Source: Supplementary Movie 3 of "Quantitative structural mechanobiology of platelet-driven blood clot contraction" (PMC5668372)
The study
The authors make clots from human platelet-rich plasma from healthy volunteers, film platelets and fibrin by time-lapse confocal microscopy, and measure the clots mechanically in a rheometer. Elsewhere they test inhibitors of myosin II and of the platelet integrin αIIbβ3; no inhibitor is mentioned for this movie.

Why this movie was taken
It is a close-up of a platelet in contact with several fibrin fibers, to complement movies of a platelet on a single fiber. Platelets are green (calcein AM); fibrin is red (Alexa Fluor 594-labeled fibrinogen). Yellow or orange is where the two colors overlap in the image. Clotting was started with calcium chloride and thrombin. The movie description says an individual platelet; the main text citing the movie speaks of a platelet aggregate. There is one panel, 20 frames. Z-stacks were taken over 30–50 min in this study, but the frame interval and time span of this movie are not given, nor whether it shows a slice or a projection. There is no printed clock or scale bar.

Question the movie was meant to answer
How do the platelet and the surrounding fibrin fibers behave over time, in shape, position and relation to each other?

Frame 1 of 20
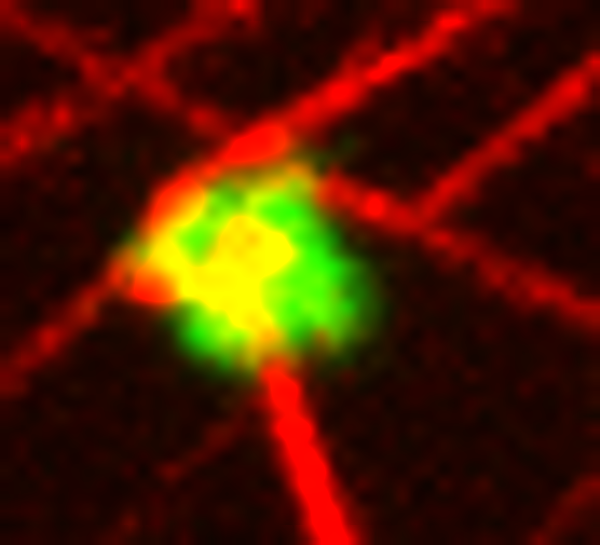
A platelet, or a small aggregate, is already anchored in a formed fibrin network, at a point where several fibers converge. Thrombin does two jobs here: it cleaves fibrinogen into fibrin, which polymerizes into branching fibers, and it activates platelets. From other work, activated platelets bind fibrin through integrin αIIbβ3, which links through talin and other adaptors to actin; myosin II pulls on that actin, often through filopodia, and the force passes into the fibers. Many platelets doing this shrink and stiffen a clot. The movie asks how one contractile unit and its fibers move and reshape each other.

The calcein-retaining cell body is intact and irregular rather than discoid, as expected after activation. One thick fiber runs straight into its lower side, another is bent along its upper left margin, and a branched fiber meets its upper right shoulder. Fibrin signal is strongest over the center and left of the body, while the right flank is almost fibrin-free, so attachment is lopsided. That central fibrin is probably material already gathered by the platelet, but fibers lying above or below it would look the same. The straight fibers could be under tension; a single frame cannot show pulling, so their later displacement is the test.

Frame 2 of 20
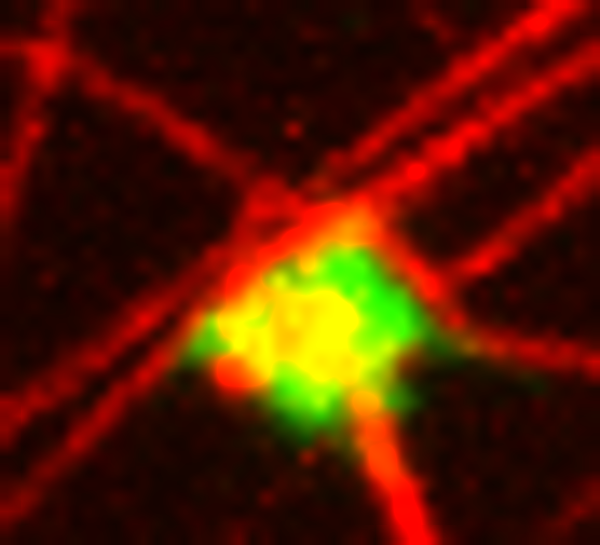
The platelet is widening its grip on the network, and fibers are closing in around it. Its right flank, nearly fibrin-free before, now tapers into a thin calcein-positive process that reaches the branched fiber. That fiber has bent where they meet, and its branch point sits closer to the cell body. This fits a filopodium-like process binding fibrin and actomyosin drawing it in, though integrin and myosin are not visible here. Another calcein-positive point extends along the fiber at the lower left.

Calcein signal now also overlaps the near end of the thick lower fiber, so the platelet may be spreading along it or reeling it in. The cell and most fibers have shifted together, so that part could be drift or pulling by the wider clot; the bend and the shortened gap are better evidence for local traction. Paired strands now flank the upper margin and may be gathered fibers, but a change in focal depth could also reveal them.

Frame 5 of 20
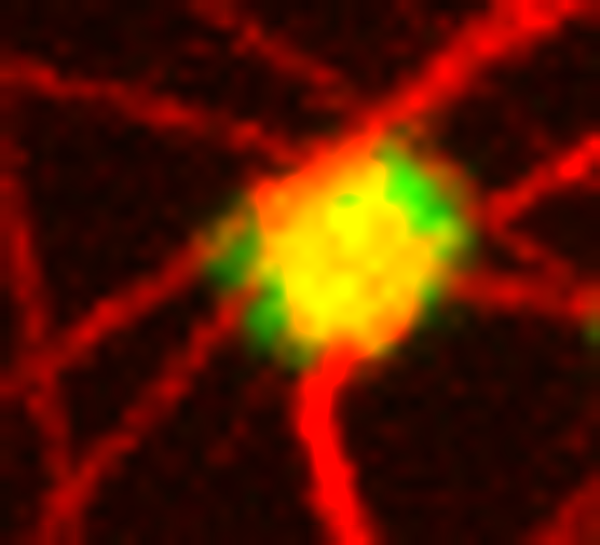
The platelet is now taking in fibrin faster than it spreads, and is rounding up into a fibrin-rich knot. Fibrin overlap jumps from about 70% to nearly 90% of the calcein area by frame 3, covering most of the former bare right flank, and stays above 80% to frame 5 with calcein-only patches at the edges. The calcein footprint does not shrink, so the cell loses its corners rather than its area. The right-hand process first brightens along its fiber, lengthening little beyond the cell's own shift, then disappears by frame 4, and that fiber now runs nearly to the rounded body. This order fits a filopodium that grips and retracts, though it could also have left focus.

The thick lower fiber, straight until frame 3, has bent sharply near the cell, most strongly in frame 5. Its near end has probably been displaced by pulling or by cell movement, and this segment is no longer a taut straight line. Calcein has left its near end, which argues against continued spreading along it. The paired upper strands now appear as one thick bundle, consistent with gathering, but other fibers entering and leaving view show that depth also changed.

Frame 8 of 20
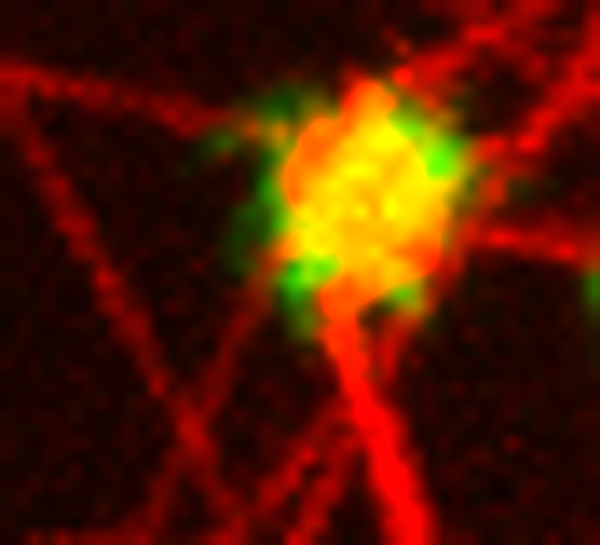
The platelet unit is now drawing the left side of the network toward itself while its fibrin-rich core stays about the same size. The fiber junction at the lower left barely gains on the body in frame 6, moving mostly sideways, then closes in frames 7 and 8, shortening its distance to the cell center by about a fifth. It rises much more than the calcein-positive neighbor at the far right, so drift of the whole clot alone cannot explain it. The left fiber swings upward carrying a calcein-positive edge, then by frame 8 is lost or merges with the upper-left fiber, where faint calcein now extends. Probably actomyosin is pulling through several adhesions at once.

The thick lower fiber is still bent in frame 6, then nearly straight in frames 7 and 8, as expected if slack was taken up, though cell movement or rotation could also do this. Its near end again overlaps calcein, weakening my argument against spreading along it. The upper bundle reappears as separate strands, so its earlier merging was not stable bundling. New fibers below the body probably entered view.

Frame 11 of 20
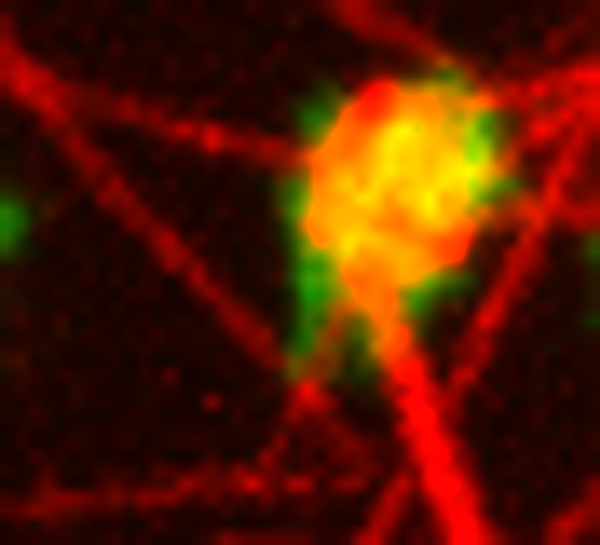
The platelet is now reaching toward the lower-left fiber junction, which is moving in to meet it, and a neighboring platelet briefly reaches for the same junction. A calcein-positive process appears from the left flank in frame 9 and lengthens by frame 10. By frame 11 it meets the junction, after the largest single-step approach of this interval. The process does not shorten much, so the junction was probably pulled largely through the short fiber joining it to the cell; the process may now add a second grip. The cell shifts only slightly, and the long left fiber swings inward while staying straight, which fits local traction.

In frame 10 the neighbor, elongated and calcein-bright at the lower left, sends out several fine curved processes. One reaches the long left fiber and its calcein follows that fiber to the junction. All of these are gone in frame 11, the step when the junction moves most, so letting go by this neighbor could have helped, though it may simply have left focus. Other calcein-positive cells also appear briefly at the left, one on the far upper-left junction in frame 9.

Faint calcein reaches well down the thick fiber in frame 9, and by frame 11 a brighter tapered cone covers its base, now favoring spreading along it. That fiber stays essentially straight.

On the right, a fiber lying against the flank in frame 8 is next seen straight and clear of the body. It may have been released, but a different focal depth could look the same.

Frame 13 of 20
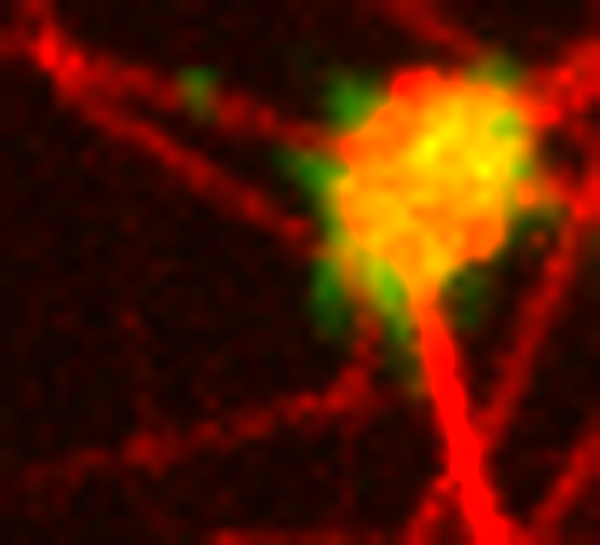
The platelet has now reeled the lower-left junction in to its flank. In frame 12 the body moves sideways with hardly any vertical shift, yet the junction and the level fiber below it rise toward it, so the gap keeps closing beyond shared motion. The largest step comes in frame 13, about twice the one before: the long left fiber has swung up, still straight, to meet the body's lower-left margin, and the lower fiber that ran nearly level is drawn into an upward peak beneath the cell. The fibrin triangle between them has collapsed. The far branch point of the left fiber keeps roughly its distance from the cell, so this is local pulling rather than drift.

The calcein process still extends past the point where the left fiber now meets the cell, so the fiber was probably hauled inward along it, by actin flow or hand-over-hand regripping, rather than by simple retraction. Slippage or a released attachment could explain why the last step is so large.

On the thick fiber, calcein overlap draws back into a shorter cone while a calcein strip lengthens beside it, so steady spreading along it is less certain than I said.

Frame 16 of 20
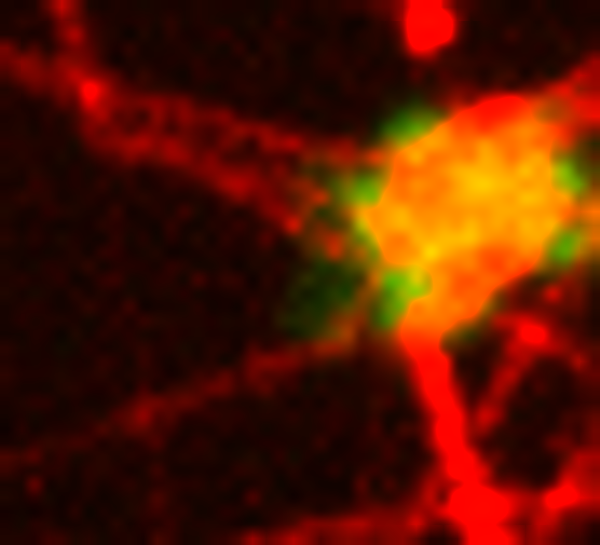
The platelet is now closing the gap to the network beneath it, with fibrin from the thick lower fiber apparently joining its core. Between frames 14 and 15 the cell moves down as the crossing at the fiber's far end moves up, so the free segment loses roughly a third of its length by frame 16. The core's lower end broadens into a fibrin-rich cone, probably the fiber's base drawn in by actomyosin. The fiber bends slightly as its ends approach and is nearly straight again by frame 16, as expected if the slack is taken up. Pulling elsewhere in the clot could still be pushing the ends together, and tilt could shorten the segment too.

The upper-left junction moves with the cell, so that side shows mainly shared motion, while the two fibers running from it to the flank now lie as a narrow pair. The lower-left fiber rises in frame 14, keeping a short steep last leg into the flank, and by frames 15–16 most of it runs straight to the cell. A calcein spot on the upper-left fiber moves toward the body in frame 14 and is gone by frame 15, fitting retraction, though it may have left focus. From frame 15 a dense, calcein-free fibrin body lies just above the cell.

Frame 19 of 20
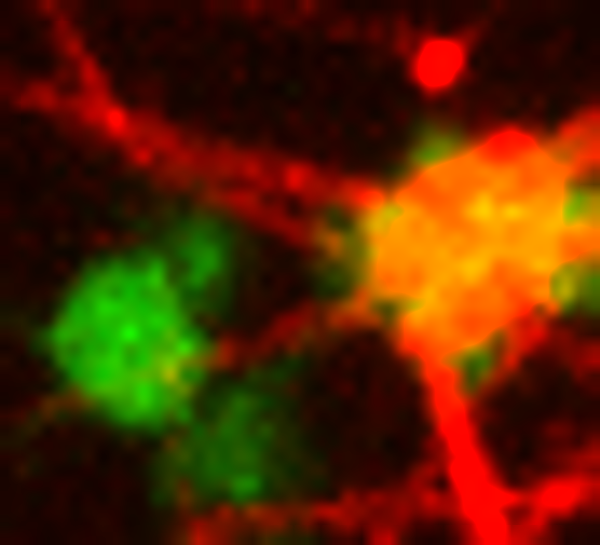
The platelet unit keeps drawing in the thick lower fiber, while other calcein-positive cells enter the space beside it and make contact with its fibers. In frame 17 calcein lies at the upper-left edge and faintly over the fiber junction there. By frame 18 a rounded cell lies between the two left fibers, with a lobe reaching the upper one; by frame 19 it overlaps the lower fiber and a dimmer body sits beside it. A faint calcein strand now runs from that dimmer body along the lower-left fiber to the core's flank, probably a process of one cell or the other. The newcomers show little fibrin overlap, so they have probably gathered far less fibrin than the core. Clot contraction may have carried them here, but such abrupt appearances could equally be a change in focal depth.

The cell moves down with its surroundings. The upper-left junction gains only a few percent on it, mostly in frame 18, so that side is still mainly shared motion. In frame 19 the lower-left fiber rises as the cell descends. Pulling by the core, the newcomer or both could narrow that angle. The thick fiber's free segment shortens by roughly another seventh and stays straight, favoring continued uptake over accumulating slack.

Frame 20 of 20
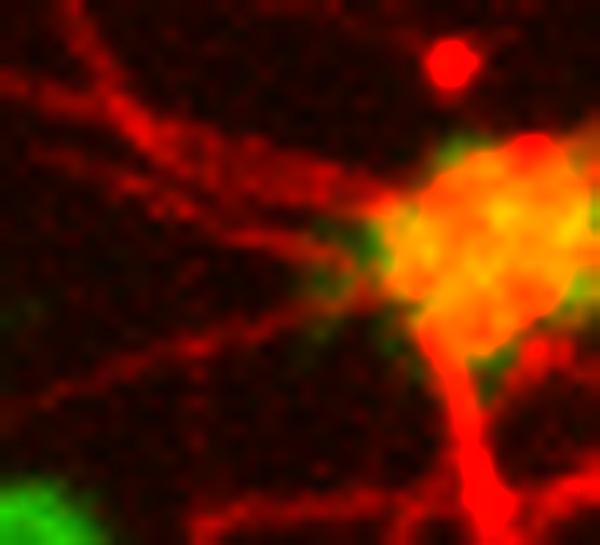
The platelet unit keeps hold of its gathered fibrin while the calcein-positive neighbors leave the space between the left fibers. The rounded cell and dimmer bodies disappear there, and a rounded cell, the same or another, sits at the lower-left edge. The calcein strand that joined the core's flank to them is gone too, so the contact did not last in this view. The lower-left fiber does not recoil: it stays nearly straight into the core's flank and rises further toward the upper-left bundle, although the core itself now shifts mostly sideways. The newcomer's pull is therefore not needed for that swing, though its departure could also have freed the fiber to move. Passing or loosely attached cells, or a depth change, fit these neighbors best.

A strand beneath the upper-left bundle now meets the lower-left fiber at a calcein-positive patch on the core's flank, suggesting a shared adhesion site, though the strand may simply have come into focus. The core and upper-left junction shift rightward together, and the thick fiber's free segment barely shortens. This last step therefore shows retained attachments more than fresh uptake; whether tension persists cannot be seen.

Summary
Thrombin-made fibrin gives an activated platelet, or small aggregate, a network to grip. From other work, integrin αIIbβ3 links fibrin to actin, and myosin II supplies the pull (PMC8394358). Neither is visible here, and times are frame numbers only.

The unit starts at a fiber convergence, with fibrin mainly over its center and left (frame 1). It extends a process to the right-hand fiber, which bends (frame 2), and becomes a rounded fibrin-rich core, mostly by frame 3. It then works on the left: the lower-left junction approaches step by step (frames 7–13), a calcein-positive process reaches it (frames 9–11), and its fibers arrive at the flank (frame 13). In frame 10 a neighboring platelet also sends fine processes to that junction, gone by frame 11. The thick lower fiber bends (frames 4–6), straightens, and loses free length mainly in frames 14–16, with further shortening to frame 19. By frame 20 several fibers still converge on the core, while neighboring cells come and go, touching fibers without visibly gathering much fibrin. The unit probably works by repeated extension, gripping and uptake.

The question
The movie answers this partly. The platelet unit goes from irregular, with an almost fibrin-free flank, to a rounded fibrin-rich core with small calcein-positive edges (frames 1–5), without its footprint shrinking. It moves with the clot, yet fibers also move relative to it: they bend (frames 2, 4–6), straighten (frames 7–8), swing inward (frames 7–13) and lose free length (frames 14–19). Local approach beyond shared drift is clearest in frames 7–13, when the lower-left junction's distance to the cell center falls by about 70%. The upper-left junction, by contrast, mostly travels with the cell. The movie does not settle whether one platelet or several act, whether fibrin lies on, inside or above the cell, or how much force is applied. Changing depth and the unknown frame interval prevent firm tracking and rates.

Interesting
1. Fibrin signal increasingly outweighs calcein in the core. Early fibrin gain is likely, because its overlap spreads from about 60% to nearly 90% of the cell in frames 1–3. Later, calcein dims steadily while fibrin signal is already saturated over much of the core, so the changing balance need not mean more fibrin. Neighbors in frames 18–20 are only slightly brighter in calcein than the core, so bleaching shared by all cells is plausible; leakage from a dying or procoagulant platelet remains possible. Confidence is moderate for early gain and low for later gain. Unsaturated separate-channel volumes with annexin V and a membrane dye would test this.

2. The lower-left junction comes in over several steps, the largest in frame 13, while a process still extends beyond the contact. This could mean hand-over-hand pulling, release of a distant attachment, or letting go by the neighbor seen reaching it in frame 10. From other work, repeated pulling by one filopodium has not been told apart from successive pulls by several (PMC10449797). Confidence is low to moderate. Faster volumetric imaging with labeled actin, and cutting the fiber by laser, would separate these.

3. A dense, calcein-free fibrin body above the core appears in frame 15 and moves almost step for step with it to frame 20. It may be a fiber seen end-on, or condensed fibrin mechanically linked to the core, but shared clot motion would look the same. Confidence is low. Three-dimensional reconstruction, then cutting any link, would test it.

